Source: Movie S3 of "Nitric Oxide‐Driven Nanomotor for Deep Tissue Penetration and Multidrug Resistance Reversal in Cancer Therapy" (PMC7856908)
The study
The authors build heparin/folic acid nanoparticles loaded with L-arginine (HFLA), with or without the drug doxorubicin. The design idea is that nitric oxide synthase (NOS) and reactive oxygen species in tumour cells turn L-arginine into nitric oxide, which is meant to drive the particles. They test how the particles behave in cultured cells, tumour spheroids and mice.

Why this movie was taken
It tests the role of cellular NOS. HFLA particles, without doxorubicin, are filmed with MCF-7/ADR cells (a doxorubicin-resistant human breast cancer line) treated with a total NOS inhibitor (L-NMMA acetate). It is a single transmitted-light view, apparently from an optical microscope. The matching figure shows particle trajectories; the red marks in the frames are probably this tracking overlay, but no label says so. No fluorescent marker is described. The stated duration is 30 s; no clock or scale bar is visible in the first and last frames.

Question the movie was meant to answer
How do HFLA particles move around these cells when NOS is inhibited?

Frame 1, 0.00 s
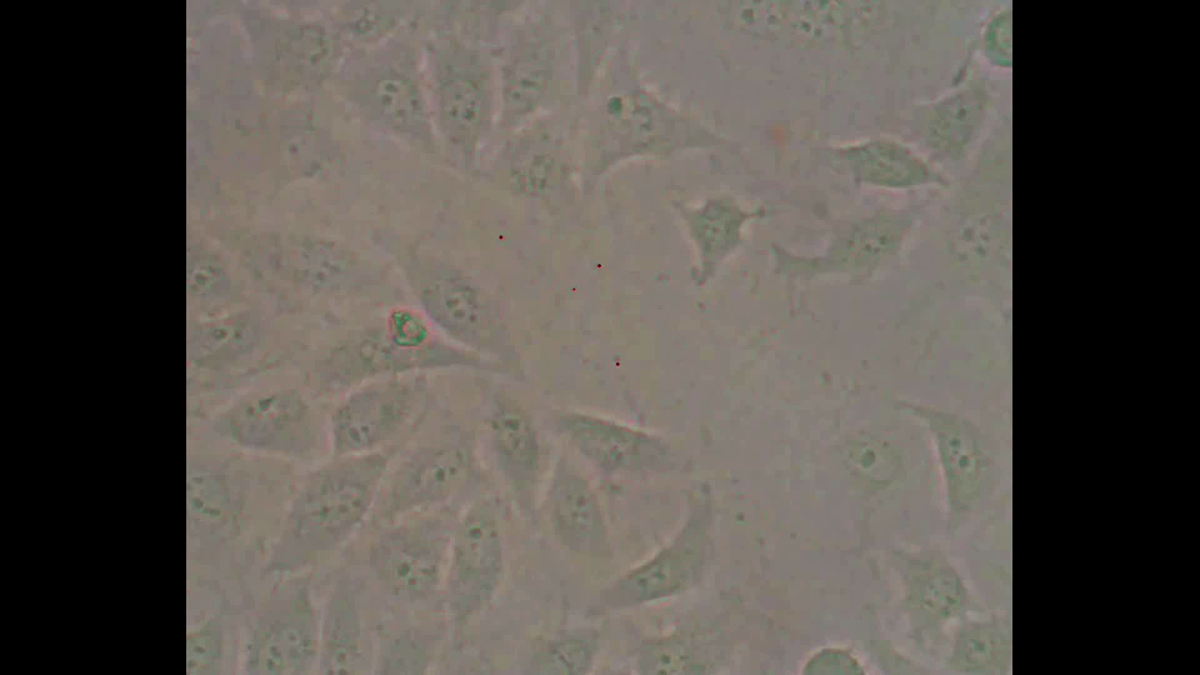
MCF-7/ADR breast cancer cells are growing here as a sparse adherent layer, bathed in medium containing HFLA particles. In cells generally, NOS uses oxygen and NADPH to oxidise L-arginine to citrulline and nitric oxide; reactive oxygen species can also oxidise arginine without the enzyme. The design idea is that NO released from the particles' arginine pushes them along. L-NMMA, an arginine analogue, competes for the NOS active site, so the experiment asks how much motion remains without that enzymatic supply. Brownian motion, fluid drift and any ROS-driven NO production could all persist, and the particles' own arginine might partly outcompete the inhibitor.

At the start, most cells look attached and viable: they are spread into polygons and spindles with tapered extensions, and their nuclei hold dense nucleoli, visible through refractive differences without a label. A few cells are rounded and refractile, including one compact, granular body lying against spread neighbours; these are probably dying or detaching, though some could be in mitosis. Four small marks, probably tracked particles or aggregates, lie in the cell-free space, where any NO from NOS would have to come from nearby cells. They have no trails yet, and neither NO nor NOS inhibition can be seen directly.

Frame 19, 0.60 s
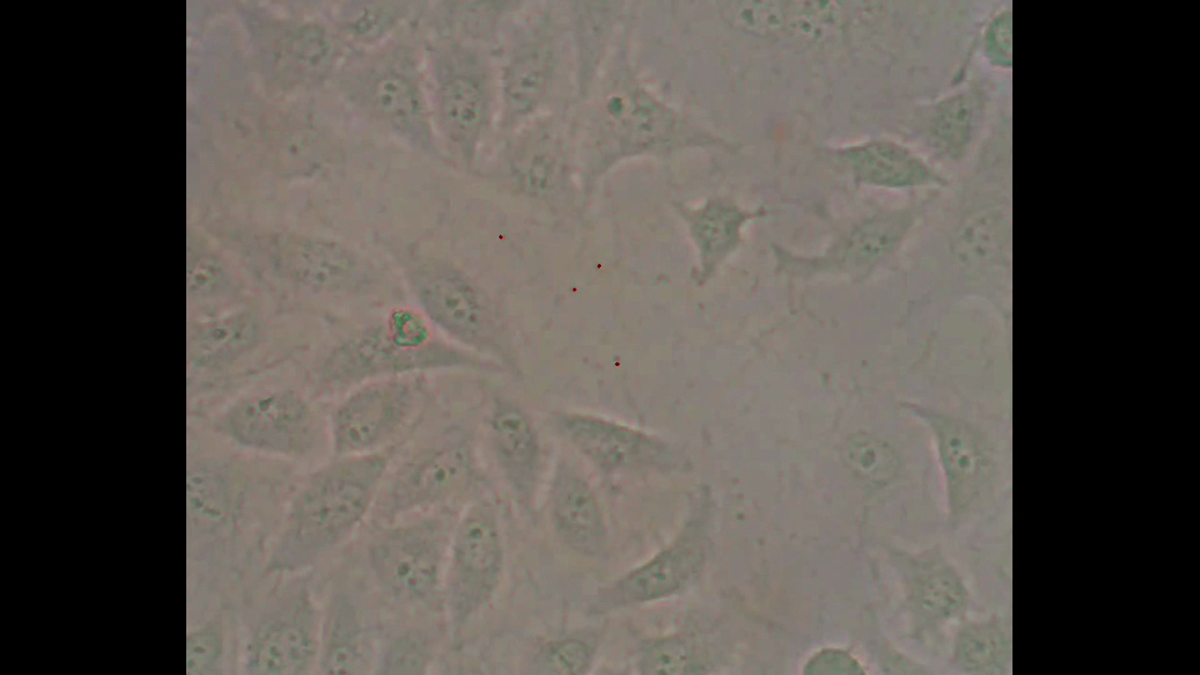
The marked HFLA particles or aggregates make no resolvable run in this first 0.6 s. All four stay within about their own width in the cell-free space, and one mark fills out slightly, which is more likely the first steps of its track being drawn than a change in the particle.

That fits weak propulsion under L-NMMA, but it does not show that NOS inhibition is the cause: the interval is very short, and any NO-producing cells lie some distance away. A freely suspended particle of a few hundred nanometres or less would typically diffuse a micrometre or more in this time, a noticeable fraction of a cell's width. The tracked objects may therefore be larger aggregates, or particles slowed by settling on or sticking to the dish.

The cells keep their outlines and the refractile body stays in place, as expected, since adherent cells usually crawl micrometres over minutes.

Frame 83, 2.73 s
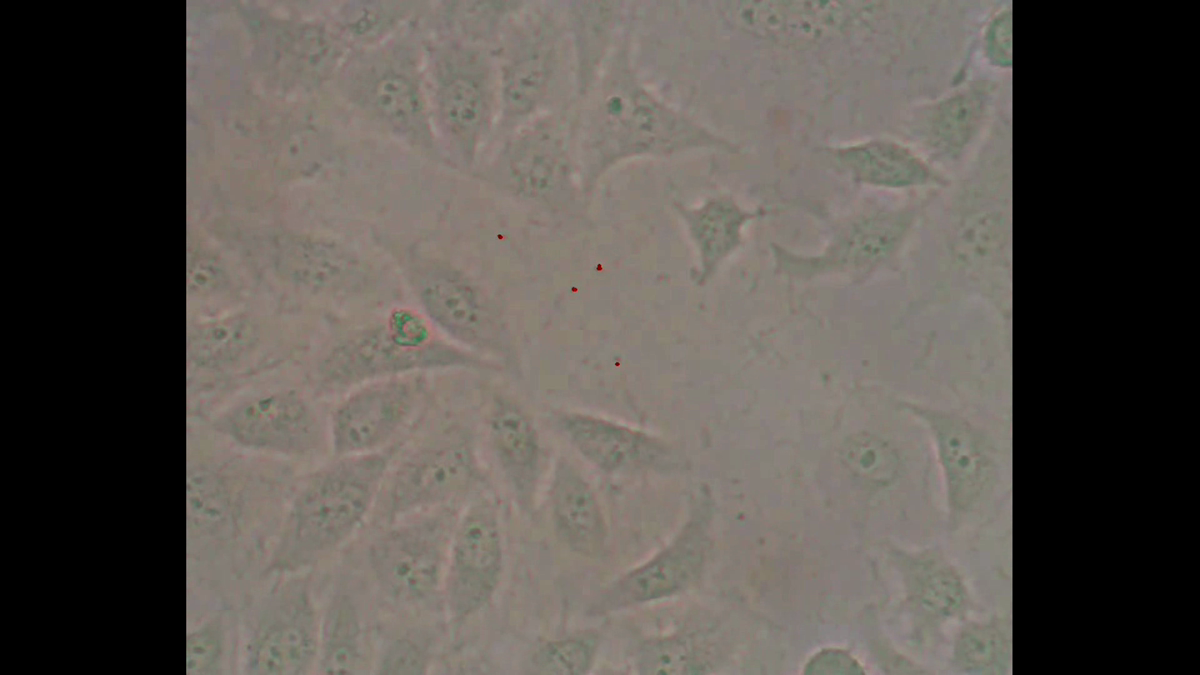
The tracked HFLA particles or aggregates are jittering in place under L-NMMA rather than travelling. Over about 2 s, three of the four tracks thicken into tiny blobs, one roughly triangular, while the one nearest the lower cells barely changes. This supports the earlier reading that the marks are tracks being drawn: small steps that keep reversing fold a track back on itself.

Blurred bodies above the focal plane do travel. One beside the upper-left cells and another in the lower cell-free space move a quarter to a third of a cell length in the same direction, so the medium is probably flowing. The tracks do not follow. Flow falls toward zero at the dish surface, so the tracked particles probably lie on or near it.

A free particle of 200-500 nm would typically diffuse 3-5 µm in this time (related HFLA particles exceeded 500 nm [PMC6393443]). These tracks span only a few percent of a cell's length, probably a micrometre or two, which points to larger aggregates or dish contact. Such hindrance could mask any NO-driven push, so the small motion cannot be credited to NOS inhibition alone. The cells do not visibly change.

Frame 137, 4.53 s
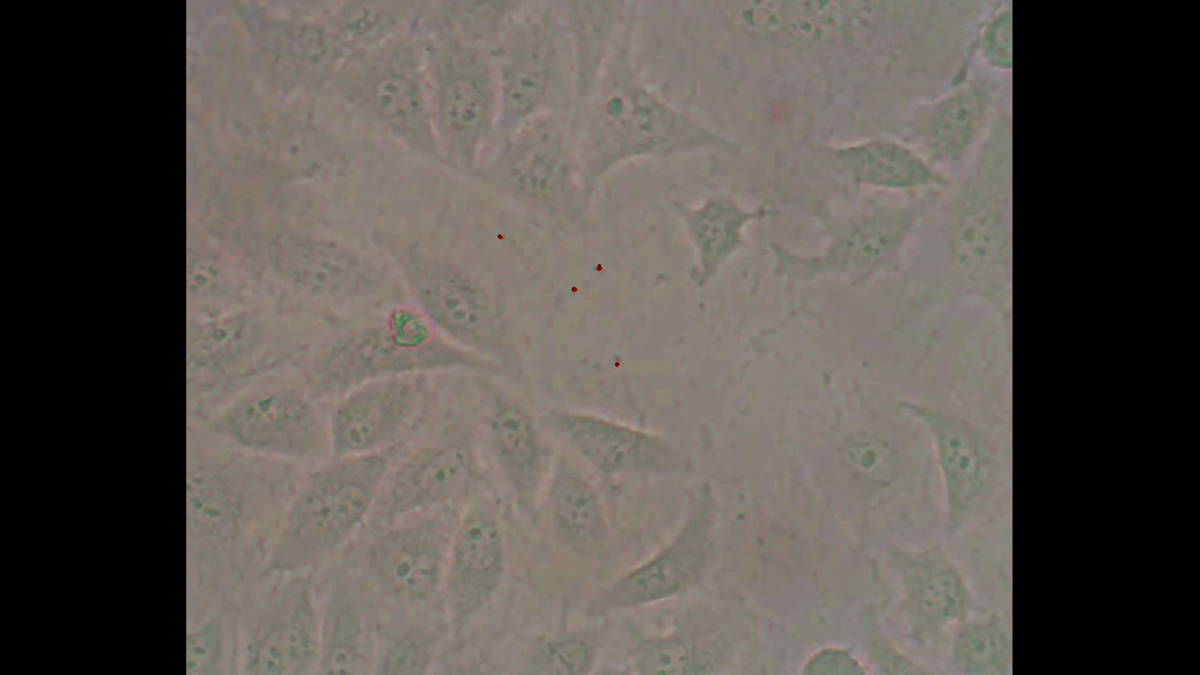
The tracked HFLA particles or aggregates remain confined under L-NMMA. Over these 1.8 s the track nearest the lower cells thickens slightly, while the other three barely grow and none leaves its starting spot. Free diffusion should widen a track only about 30% between 2.7 and 4.5 s, so such slight growth cannot separate slow diffusion from tethering; the small absolute size of the tracks still points to large aggregates or contact with the dish.

Compact, folded tracks do not by themselves exclude propulsion. Rotational diffusion reorients a freely turning particle of a few hundred nanometres within milliseconds to tens of milliseconds, so an NO-driven push would probably appear as faster random wandering rather than a straight run. These tracks show little wandering of any kind, but without uninhibited cells for comparison, that cannot be assigned to NOS loss.

The blurred bodies overhead drift on by about a fifth to a quarter of a cell length, so flow above the layer continues without carrying the marked particles. The cells and the refractile body show no visible change, so there is no sign of acute injury or detachment in this interval.

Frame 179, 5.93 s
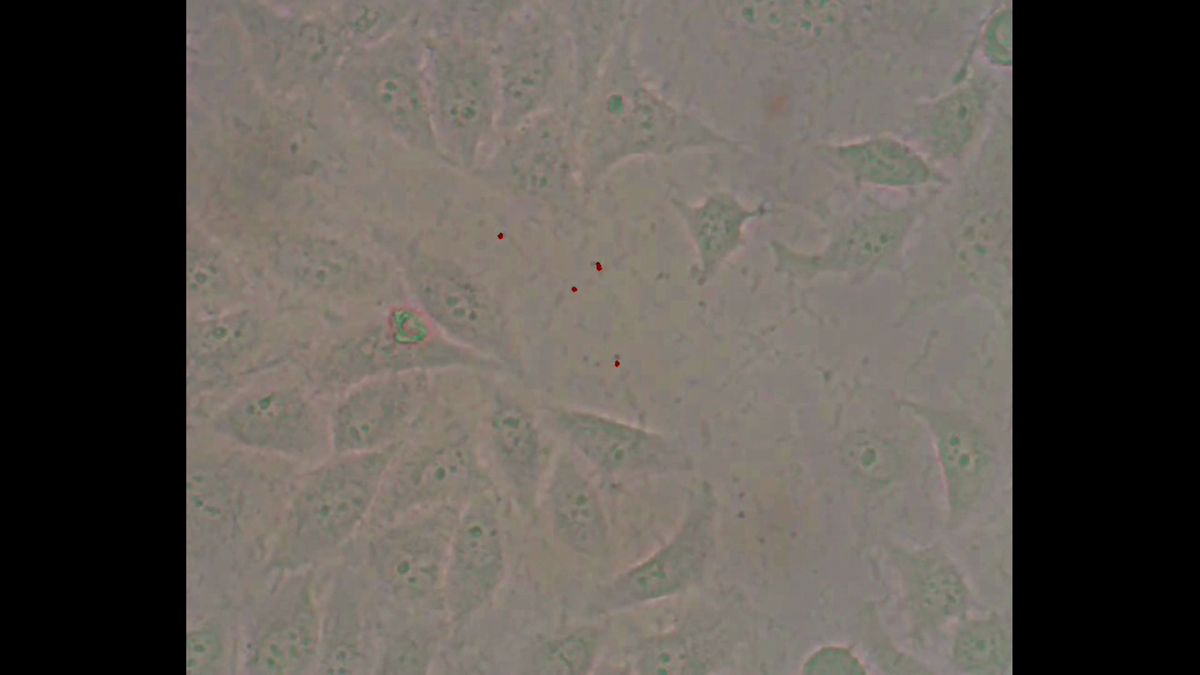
The tracked HFLA particles or aggregates make no clear move of their own under L-NMMA; the dish moves instead. Between about 5.1 and 5.6 s every cell, nucleolus and granule shifts together by roughly 2% of a cell length, probably about half a micrometre, and stays there. The tracks that grow, including the short spur on the one nearest the star-shaped cell, grow on that same side by that same amount. A track drawn across a moving stage records the stage, so this growth is no evidence of residual NO propulsion, from ROS or incompletely inhibited NOS. The particles shift with the cells, as expected if they rest on the same surface.

The blurred bodies above the cells drift on through the medium by about a fifth of a cell length, far more than the stage shift, so flow continues overhead. The cells keep their shapes and contacts, with no visible response to particles or inhibitor, which is unsurprising over seconds.

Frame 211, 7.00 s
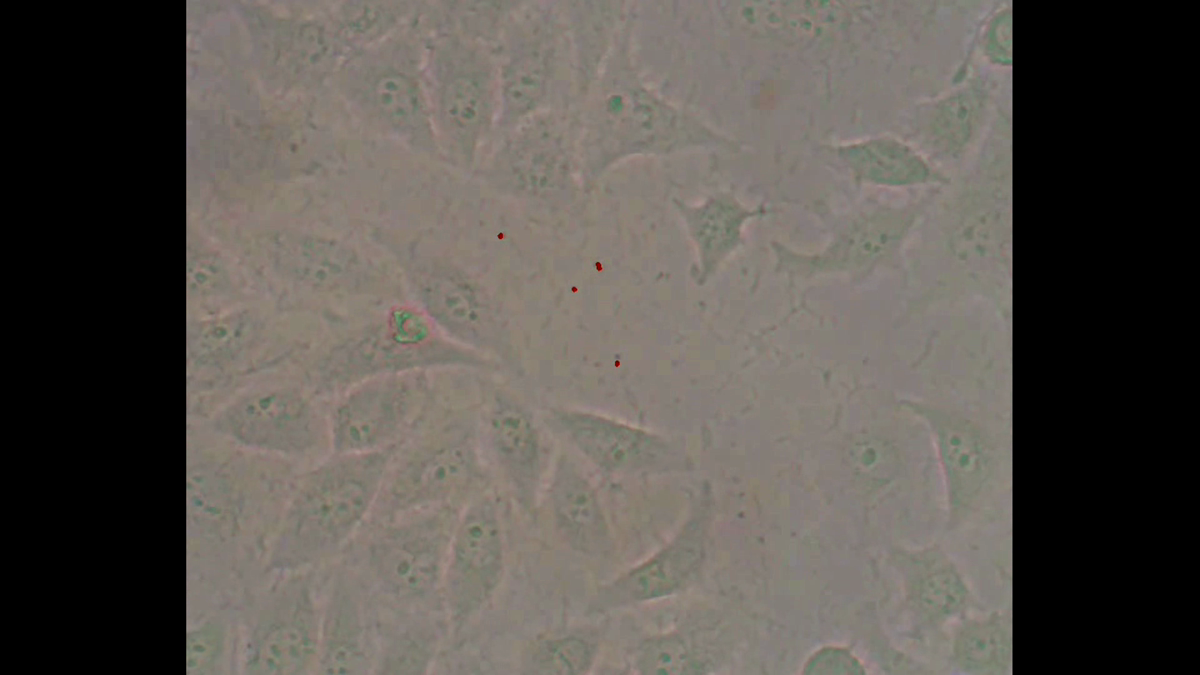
The HFLA particles or aggregates stay confined under L-NMMA, and over this 1.1 s none of the four tracks extends. The nucleoli and refractile body hold their positions, so the stage is now still and the cells serve as a fixed reference. Small dark granules without tracks, including one just above the lowest track, also stay put. If these are HFLA aggregates too, then settling on or sticking to the dish is probably common, which would mute both Brownian motion and any NO-driven push. They could equally be cell debris.

The blurred bodies overhead keep drifting until about 6.9 s, by about a sixth of a cell length, then lurch sideways together by up to a third of a cell length within a tenth of a second. Neither cells nor marked particles move with them. A knock that rocks the medium could do this, since fluid against the dish hardly moves; a deflected light path could look similar. The cells keep their shapes and contacts.

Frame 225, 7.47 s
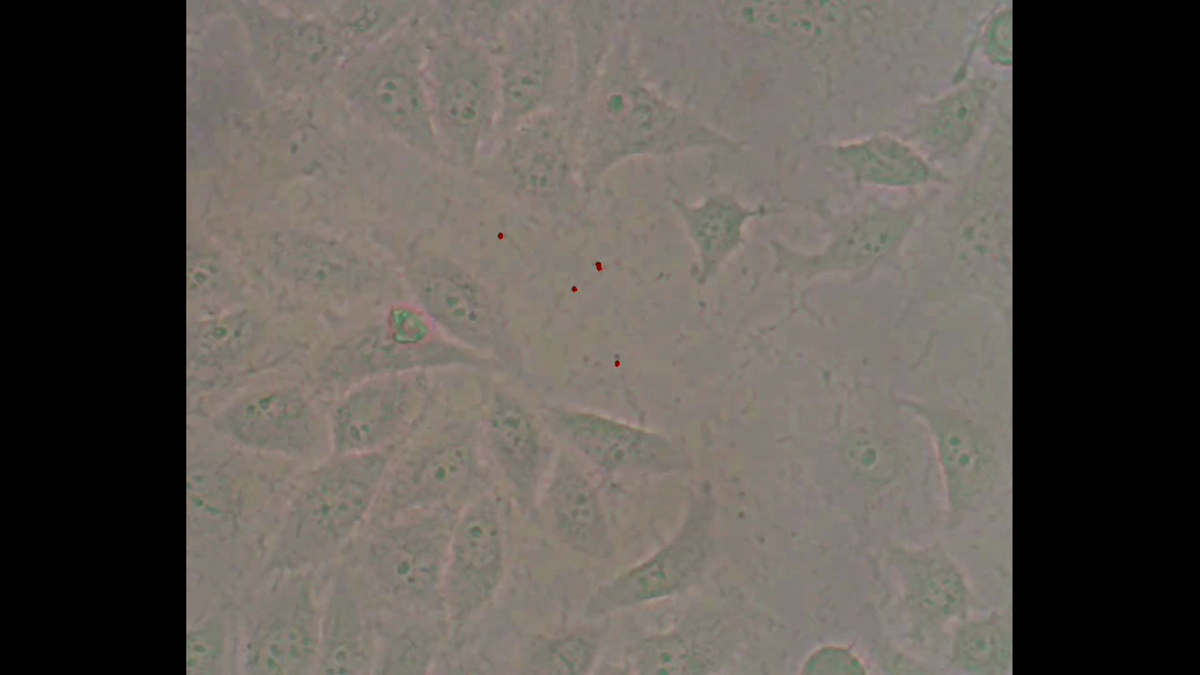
The HFLA particles or aggregates stay confined under L-NMMA while the blurred bodies above them remain thrown to one side. Over this half second the bodies jerk about, the larger ones roughly half a cell length off their earlier course and the small smudge above the star-shaped cell about a fifth. None of the four tracks gains a step. An untracked granule beside the upper-left cells also holds its place. Material well above the dish responds to the disturbance and objects at the dish do not, which fits, but does not prove, particles resting on or stuck to the surface.

Distance from the cells probably matters little for NO itself: in water, NO typically diffuses tens of micrometres in half a second. NO arriving from a cell would be nearly uniform across so small a particle, however, and would hardly push it. Propulsion probably needs arginine to be oxidised at the particle, where NOS, largely intracellular, may have little access even without inhibitor.

The cells and refractile body keep their shapes.

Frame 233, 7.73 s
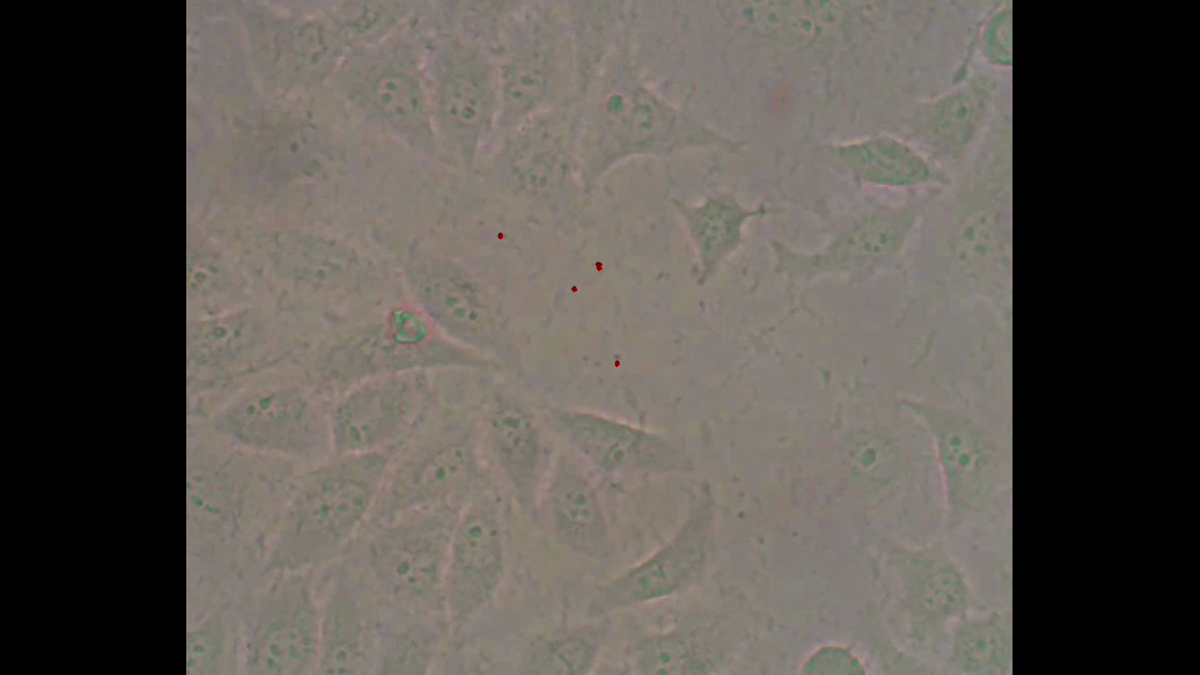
The tracked HFLA particles or aggregates stay in place under L-NMMA while the blurred bodies above them swing back. In this quarter second the two larger blurs move sideways by roughly half a cell length, slightly past their earlier line, one of them over a fixed granule beside the upper-left cells. The smaller smudge above the star-shaped cell moves the same way by about half as much.

Such a quick return is too fast for diffusion of bodies that size and unlike steady flow. It would fit medium rocking after a knock, with the smudge floating lower, where fluid moves less. A light path that is deflected and springs back could produce the same pattern, because it displaces out-of-focus images in proportion to their height, so the cause is uncertain.

The cells, refractile body and granule do not shift, which rules out stage motion. The tracked particles ride out the disturbance too, which is expected at the dish and says nothing about NOS.

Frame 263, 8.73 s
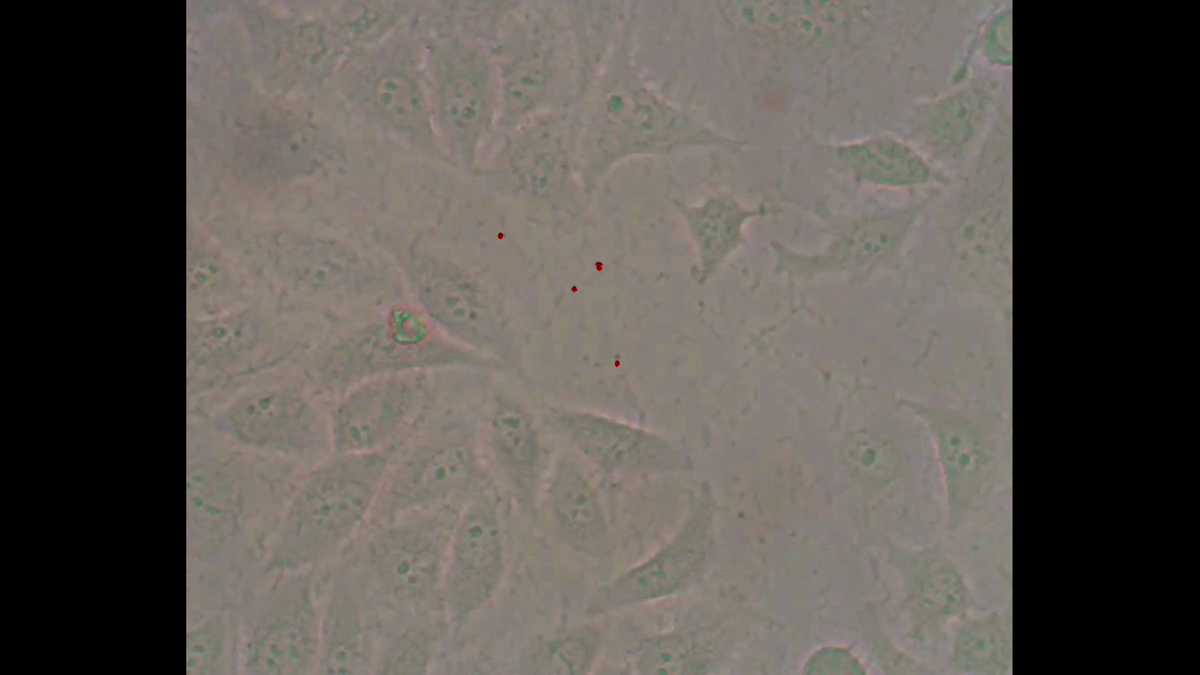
The tracked HFLA particles or aggregates stay confined under L-NMMA, and none of the four tracks visibly extends in this second. From 2.7 to 8.7 s, free diffusion should widen a track by about 80%. Apart from the brief stage shift, growth since then has been slight, which favours tethering over slow free diffusion, although the drawn mark's thickness could hide small steps. One possible tether is protein on the dish: fibronectin and vitronectin, from serum or secreted by cells, have heparin-binding sites (for fibronectin, PMC5473823) that could hold the particles' heparin. Such binding would mute motion whether or not NOS is active, and nothing here tests it.

The blurred bodies settle after their swing. They rock back slightly and by about 8.4 s are again close to the line they followed before it, having lost little ground. Something disturbed their images or the medium briefly, but the underlying drift is unchanged, so weak flow above the layer remains the best explanation. The cells and refractile body do not visibly change.

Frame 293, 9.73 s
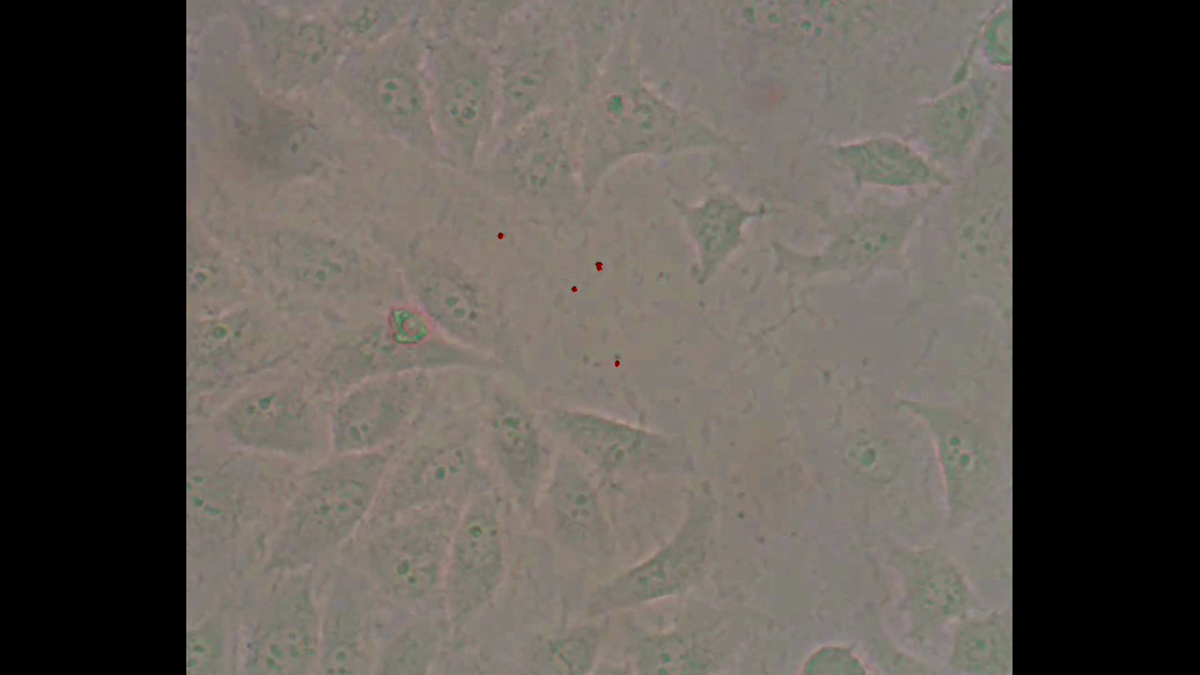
The HFLA particles or aggregates stay held in place under L-NMMA, and none of the four tracks visibly lengthens in this second. The untracked granule just above the lowest track keeps its spacing from it. Two freely diffusing particles would be expected to change their separation, and shared drift cannot hide that, so if the granule is also HFLA, both are probably stuck. It could still be debris on the dish.

No particle visibly hops or escapes either. A heparin-rich surface could make many weak contacts at once with proteins on the dish, and such multivalent binding typically releases slowly because the contacts rarely all break together. That is a guess, but it would fit tracks that plateau.

The shadow by the upper-left cells darkens and moves on past the fixed granule by about an eighth of a cell length, and the broad blur in the cell-free space advances equally in the same direction. Flow overhead therefore continues, while whatever touches the dish stays put. The cells and refractile body show no visible change.

